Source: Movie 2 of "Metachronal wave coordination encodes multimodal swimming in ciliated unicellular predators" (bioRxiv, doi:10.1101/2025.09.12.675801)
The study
The authors film freely swimming Didinium nasutum, a nearly spherical ciliate with two bands of cilia around its body (one anterior, one at the midsection), at high speed, and relate how the cilia move and coordinate to how the cell swims.

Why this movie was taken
It is part of the basic description of ciliary beating during directed straight swimming, and corresponds to the kymograph of Fig. 1B. Untreated cell; no fluorescent marker. Single-panel greyscale DIC, 20x objective, 1000 frames per second; the printed clock runs from 0 to 209 ms over 210 frames. Scale bar 20 µm. The view is a small crop of a cell seen from the side, with cilia at its edge. Which band is shown, which way is anterior, and whether the frames were aligned to cancel swimming are not stated for this movie.

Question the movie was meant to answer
What shape and position do the cilia take through their beat cycle while the cell swims straight?

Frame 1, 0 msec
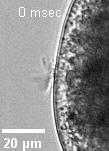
*Didinium nasutum* is a single-celled hunter that swims with two girdles of cilia, leaving most of the body surface between them bare. In ciliates generally, each cilium grows from a basal body anchored in the stiff cortex, and ATP-driven dyneins slide its microtubule doublets past one another to bend it. A fast, extended power stroke pushes water toward the rear, and a more curved recovery stroke, often close to the surface, returns the cilium with less drag. Neighbours usually beat slightly out of step, as metachronal waves, and a rise in ciliary calcium can reverse the stroke. At a millisecond per frame, this movie can resolve the positions a cilium takes within one beat during straight swimming.

Here the cilia emerge from one short stretch of the cell's edge, presumably a girdle cut in profile, while the cortex on either side is smooth and bare. They hold different postures at the same instant: a bundle roughly 8 µm long leans along the surface, a fainter one projects nearly straight out, and blurred pieces on the other side of the base are probably cilia crossing the focal plane. That spread suggests neighbours at different beat phases, but a single frame cannot separate power from recovery stroke. The granular, opaque cytoplasm behind the clear cortex gives no phase information.

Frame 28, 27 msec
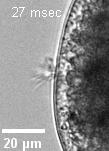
The girdle's cilia sweep from one side of their base to the other, and different groups make the sweep at different times. At 0-9 ms a blurred set, at another depth, tilts from straight out toward the side where the first bundle lay. A sharper set follows: its cilia lie near the cortex on the opposite side at 9 ms, swing outward by 14-18 ms, and by 27 ms are splayed past perpendicular, about 9 µm long. Because the girdle runs through the depth of the image, this delay between groups fits a metachronal wave passing around the cell.

At 14-18 ms the sharp set appears as bright beads, supporting the idea that cilia bend through the focal plane; by 22-27 ms they are straighter streaks lying more within it. Dyneins are probably driving an extended power stroke after a sideways-bent recovery. The camera's fixed grain slides past the cell toward the side where the sweep ends, at about 0.25 µm per ms, so the cell is being held in view while it advances toward the side where the sweep starts. The cilia therefore sweep rearward, as a power stroke for forward swimming should. The cortex keeps its shape, so the bending is confined to the cilia.

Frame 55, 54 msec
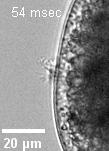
The girdle's cilia finish one sweep and appear to begin the next, giving a first estimate of the beat period. By 32 ms the in-focus cilia form a straight, parallel bundle well past perpendicular; by 36 ms they curve toward the cortex, and by 40 ms they are hard to make out. Beads reappear on the opposite side at 50 ms, as they first did at 9-10 ms, and spread outward by 54 ms. If this is the same set, the cycle takes about 40 ms, or 25 beats per second.

The return crosses no visible outward arc, so the cilia probably swing back sideways, bent near the surface and through the focal plane. This strengthens the reading of the straight sweep as the power stroke.

An out-of-focus group makes the same sweep later, standing perpendicular at about 35 ms and lying near the cortex by 50 ms, when a fainter group stands out behind it. That ordered succession strengthens the case for a metachronal wave.

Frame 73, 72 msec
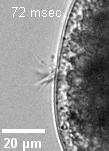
The girdle's cilia repeat the outward sweep of the previous beat almost exactly, which supports the period of about 40 ms: they cross perpendicular at about 60 ms, having done so at about 20 ms, and the straight, parallel bundle of 32 ms reappears at 69-72 ms. The beaded cilia of 54-57 ms become in-plane streaks near perpendicular at 60 ms and then pass it, turning 60-70° in 18 ms. The turn is uneven: about 40° comes in the first 6 ms and the rest takes 12 ms. A rapid swing that ends extended fits a power stroke.

At 63-66 ms the tips curve ahead of their shafts, and by 72 ms each cilium is straight. Probably dynein activity straightens the proximal shaft last, though bending out of the focal plane could look similar.

An out-of-focus group appears on the starting side at 63-66 ms, fans outward by 69 ms and partly reaches perpendicular at 72 ms. It trails the sharp set by roughly 12 ms, a third of a beat, close to the lag in the previous cycle. A steady lag is what metachronal coordination predicts.

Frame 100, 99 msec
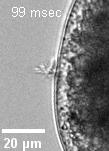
The girdle's cilia complete the second beat and begin a third, and the added cycle supports the period estimate. The sharp set curls toward the cortex at 76 ms and is lost by 81 ms, as at 36 and 40 ms, and its beads return to the starting side by 90 ms and spread at 94 ms. These repeats again put the beat at about 40 ms (25 per second).

The sharp set is out of sight for at most about 14 ms, less than the 20 ms or more of visible sweep, again with no outward arc. At 99 ms the cilia reach perpendicular still beaded, whereas they were streaks at 60 ms. They probably remain tilted across the focal plane, so part of the beaded phase may be late recovery rather than power stroke.

The out-of-focus group curls at 86 ms, about 10 ms behind, while a fainter group stands nearly perpendicular. This stepped succession again fits a metachronal wave.

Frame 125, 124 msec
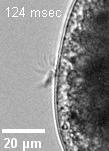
The girdle's cilia finish a third sweep on schedule, with three groups at successive phases. The sharp set passes perpendicular, lies further over by 116 ms and is lost by 120 ms, as at 40 and 81 ms, which supports about 40 ms per beat. The out-of-focus group fans out at 107 ms, passes perpendicular at about 112 ms and leans close to the cortex by 124 ms, turning about 100° in 17 ms. It stays extended and compact most of the way, as a water-pushing power stroke should. A fainter group then fans out on the starting side, extending the metachronal succession. Its fine striping may include defocus fringes, so I would not count cilia from it.

The sharp set was still beaded past perpendicular at 103 ms, which weakens my suggestion that beading marks late recovery. The cilia more likely sweep partly across the focal plane, perhaps at an angle that varies between beats or as the cell turns.

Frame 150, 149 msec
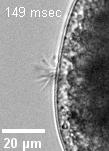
The girdle's cilia begin a fourth outward sweep on schedule. Beads spread from the starting side at 132 ms, after doing so at about 14-18, 54 and 94 ms, which puts the beat at 38-40 ms (about 26 per second). Such steadiness suggests that dyneins are cycling under constant conditions, as expected in straight swimming.

At 128 ms the returning cilia arch in a hooked curve close to the cortex, the most direct sign yet of a bent, low recovery. They swing outward by 136 ms, pass perpendicular with curved tips at 141 ms, and are straighter by 145-149 ms. Bending thus probably gives way to extension during the power stroke.

The out-of-focus group is lost near the cortex by about 132 ms, then fans out on the starting side at 141-149 ms, again trailing as a metachronal wave predicts. The sharp cilia are splayed at 149 ms, where earlier beats gave a parallel bundle, so neighbours' phase or tilt probably varies between beats.

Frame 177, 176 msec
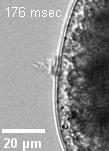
The girdle's cilia close the fourth beat and start a fifth. Beads spread again from the starting side at 172 ms, so four cycles since about 14-18 ms average roughly 39 ms (25-26 per second), with no sign of slowing or reversal.

The clearest power-stroke posture comes from the out-of-focus group. It stands perpendicular at 154 ms and stays a compact, nearly straight bundle through 158-162 ms. By 167 ms it looks shorter and lies near the cortex, and by 172 ms only short, curled pieces remain within about 3 µm of the base. Its cilia thus probably bend low and sideways before returning, which would keep drag small, though foreshortening contributes. The tight bundling suggests that close neighbours beat nearly in step, perhaps through the water they share.

This group passed perpendicular about 13 ms after the sharp set, again a third of a cycle, and a fainter group fanned out behind it at 158-167 ms. The metachronal lag therefore holds from beat to beat.

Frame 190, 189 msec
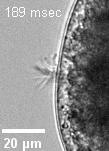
The girdle's fifth power stroke is under way, and the next group uncurls to follow it. The in-focus cilia cross perpendicular at about 178-180 ms, close to 39 ms after the last crossing. They turn roughly 50-60° between 176 and 185 ms but barely advance by 189 ms, when they are straight and splayed. The stroke is therefore fastest through its middle, and the extended cilia slow as they near the end of it.

The out-of-focus group gives the best view yet of recovery giving way to the power stroke. Its cilia form a closed, arched outline about 7 µm long against the cortex at 178-182 ms, open it outward by 185-187 ms, and extend as a bundle just short of perpendicular at 189 ms. Dyneins are probably releasing the recovery bend as the shaft swings out, though overlapping cilia could exaggerate the loop. This again places the group about a third of a beat behind, with another starting behind it.

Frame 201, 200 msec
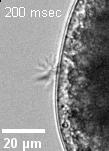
The girdle's next group carries the fifth power stroke past perpendicular while the in-focus cilia leave theirs. The out-of-focus bundle is nearly straight, stands perpendicular at 193-194 ms and lies about 20° beyond by 200 ms. Its previous crossing was at 154 ms, so this separate group also beats about every 39-40 ms, and it trails the in-focus set by about 14 ms. A shared period and a steady lag are what a metachronal wave needs; groups at unrelated frequencies would drift apart.

The in-focus cilia, still straight and splayed at 191 ms, fade from 193 ms and by 200 ms leave only short, blurred pieces nearer the cortex. They are probably folding sideways into recovery.

On the starting side, a third group holds a closed arch against the cortex at 191-193 ms, then opens into thin, curved cilia by 194-200 ms. This repeats the uncurling seen in the group ahead, so that shape change probably belongs to every cilium's cycle.

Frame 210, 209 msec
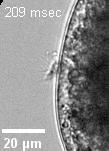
The girdle's following group finishes its fifth sweep just as the in-focus group reappears to begin a sixth. The out-of-focus bundle goes from about 20° past perpendicular at 200 ms to roughly 60° by 208-209 ms, bringing its tips from about 8 to 4 µm from the cortex. It holds together as a compact bundle until about 204 ms, then thins and shortens, probably as its cilia start to bend out of the focal plane into recovery. A bright outline grows along its outer flank at 206-209 ms. The same flank showed at this phase at about 127 and 167 ms, so the outline is probably part of this folding bundle rather than the in-focus cilia returning.

The in-focus cilia's last short pieces vanish by about 203 ms, and beads emerge on the starting side at 208-209 ms. They first appeared there at about 50 ms in an earlier beat, so four cycles average 39-40 ms.

Faint cilia fan out behind, so the metachronal succession continues without slowing or reversal. The camera grain still slides rearward past the cell, at about 0.11 µm per ms, less than half its early rate. The cell therefore still moves forward, but more slowly in the image plane although its beat has not changed; it may be tilting out of the plane.

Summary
*Didinium* swims by beating girdles of cilia anchored in a stiff cortex, which keeps its outline here while only the cilia bend. Dyneins presumably drive each bend. Through 209 ms, the sharply focused group repeats one cycle. It spreads from the starting side at about 14-18, 54, 94, 132 and 172 ms, and begins again at 208-209 ms, so it beats every 39-40 ms (about 25 per second). Its cilia, about 8-9 µm long, swing out through perpendicular (20, 60, 99, 141 and 178-180 ms), straighten beyond it, then fold and disappear near the cortex. They return without a visible outward arc. A group outside the focal plane repeats this 12-15 ms, about a third of a beat, later, crossing perpendicular at 154 and 193-194 ms, with a fainter group behind it. The stable lag fits a metachronal wave passing around the cell and would smooth thrust. Which way round it travels cannot be read here, because defocus does not say whether the later group is nearer or deeper. I saw no pause or reversal of the beat.

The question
Largely answered for the power stroke. The cilia sweep one way as extended, nearly straight bundles (32, 69-72, 158-162 and 194-200 ms). The frames were aligned to the cell, and the camera's fixed grain slides past it toward the side where the sweep ends, so the cell advances toward the side where the sweep starts. The extended sweep therefore points rearward and is the power stroke. The cilia then shorten in view near the cortex (76, 167-172 and 208-209 ms) and appear to return low and curved (the hook at 128 ms and arches at 178-182 ms) before uncurling outward (185-189 ms). The recovery path is less clear, because the cilia leave the focal plane and groups overlap. The girdle is probably the midsection one, since the cell's outline runs through it smoothly, without the sharp shoulder that carries the anterior girdle.

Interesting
1. Cilia move in compact bundles. These may be pectinelles, the short ciliary combs known from *Didinium* girdles, working as paddles. Moderately sure; labelling basal bodies and filming the girdle face-on would test it.

2. The sharp group is out of sight for at most about 14 ms, which could suggest a quick recovery, whereas *Paramecium* is described as having a lazy return stroke [PMC8964087]. But the following group takes about 18 ms from lying near the cortex (167 ms) to opening its arch (185 ms), and about as long to sweep extended (187-204 ms). Recovery may therefore fill nearly half the beat. Low confidence; fast multi-plane imaging of single cilia would settle it.

3. Bundles end parallel at 32 and 72 ms but splayed at 149 and 189 ms, though the cytoplasmic granules, including a ring-shaped cortical inclusion, stay recognisable from 0 to 209 ms. The cell therefore probably rolls little, and timing within a bundle may vary instead. Yet its in-plane advance falls from about 0.25 to 0.11 mm/s while the beat stays the same, so it may tilt out of the plane. Low to moderate confidence; tracking single cilia and the cell's position in depth over many beats would separate these.

